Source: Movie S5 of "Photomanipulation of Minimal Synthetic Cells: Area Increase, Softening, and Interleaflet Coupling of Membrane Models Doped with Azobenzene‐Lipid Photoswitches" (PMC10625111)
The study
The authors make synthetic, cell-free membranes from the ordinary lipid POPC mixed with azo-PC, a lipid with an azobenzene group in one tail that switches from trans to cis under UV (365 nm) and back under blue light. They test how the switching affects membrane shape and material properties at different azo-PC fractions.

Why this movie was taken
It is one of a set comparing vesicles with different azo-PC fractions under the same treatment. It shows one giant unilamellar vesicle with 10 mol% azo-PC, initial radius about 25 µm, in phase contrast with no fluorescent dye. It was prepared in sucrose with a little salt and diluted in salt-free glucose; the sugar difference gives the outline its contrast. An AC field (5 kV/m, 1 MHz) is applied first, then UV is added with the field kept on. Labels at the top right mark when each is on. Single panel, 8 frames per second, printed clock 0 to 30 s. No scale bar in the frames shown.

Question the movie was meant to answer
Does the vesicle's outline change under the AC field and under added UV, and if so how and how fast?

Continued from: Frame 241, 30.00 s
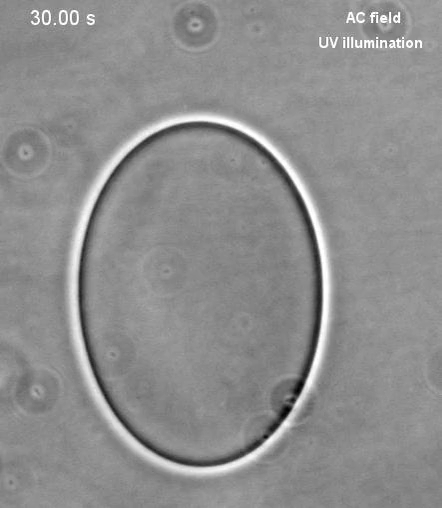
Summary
This vesicle is a protein-free lipid bilayer around trapped sugar, so over seconds its volume is nearly fixed and only usable membrane area lets it leave a sphere. It was circular at rest (0–1.75 s). The AC field, first labelled at 1.88 s, stretched it by 2.00 s into a slight prolate, aspect ratio about 1.08. That needed only about 0.1% extra area, probably flattened undulations. Tension then balanced the electrical pull for about 10 s, with only about 0.2% of further lengthening.

UV, labelled from 13.38 s, broke that balance under the unchanged field. Aspect ratio rose to about 1.27 by 13.50 s, 1.33 by 13.62 s and 1.42 by about 14.5 s, then held to 30 s apart from a slight relaxation of about 0.01. Both flanks drew in as the poles advanced, so estimated volume stayed constant within 1–2% while apparent area rose about 2%. Switching to bulkier cis azo-PC probably expanded and perhaps softened the bilayer until tension balanced the field again.

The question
Yes: the outline changes at both steps. The field alone produced a small elongation, to an aspect ratio of 1.08–1.09, almost all within one frame (1.88–2.00 s). Added UV produced a much larger one, to about 1.42, most of it within 0.25 s of the label (13.38–13.62 s), with a time constant near 0.25 s and complete in roughly 1 s. The nearly flat plateaus at 3.25–13.25 s and 15.25–30.00 s show that neither step was slow creep.

The movie answers this clearly for one vesicle. It has no UV without field and no UV-off period, so by itself it only partly supports the cause. Companion movies fill two gaps: a POPC vesicle without azo-PC stays near 1.04–1.05 under the same field and UV, and another 10 mol% vesicle, with the field kept on, goes from about 1.13 to 1.62 under UV and back to about 1.15 under blue light, repeatedly. Azo-PC switching is therefore very likely the cause, and the change is reversible in that vesicle.

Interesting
1. Area per switchable lipid. If the 2% gain is all molecular, it implies roughly 20% expansion per azo-PC, assuming similar lipid areas and nearly complete switching. That is plausible: in pure azo-PC bilayers, 83% cis lipid thins the membrane by 8 of 41 Å, though in deionised water UV thinned it by only 4–5 Å (PMC11636378). Confidence is low to moderate, because softening could release undulations too. Aspirating vesicles with micropipettes at several tensions, with bending stiffness measured by fluctuation analysis, would separate the two.

2. Barrier kept after switching. Other lipid mixtures with 2–12 mol% photolipid became permeable after switching to cis (PMC9536078). Here the cis-containing vesicle held its shape for about 15 s so closely that net swelling was at most about 0.1%, if its usable area stayed fixed. Its edge contrast fell by only about 5% over that time, after a slightly larger fall before UV, so a focus change is as likely as leakage. I am fairly sure it did not leak grossly, but not about slow or small-solute leakage. Dye-influx assays and minutes-long recordings under UV would test it.

3. Drift that started with the field. The vesicle had no measurable motion along its long axis before the field, then moved at about 0.7–0.9 µm/s as soon as the field came on, so the field or a flow it sets up probably drives it. The pace rose briefly to about 1 µm/s during the UV elongation, then fell to about 0.25 µm/s by 25 s. The azo-free vesicle also began to drift along this axis with the field and slowed within a few seconds of UV, so the slowing need not involve azo-PC. Tracer beads, and UV and field switched separately, would distinguish these.

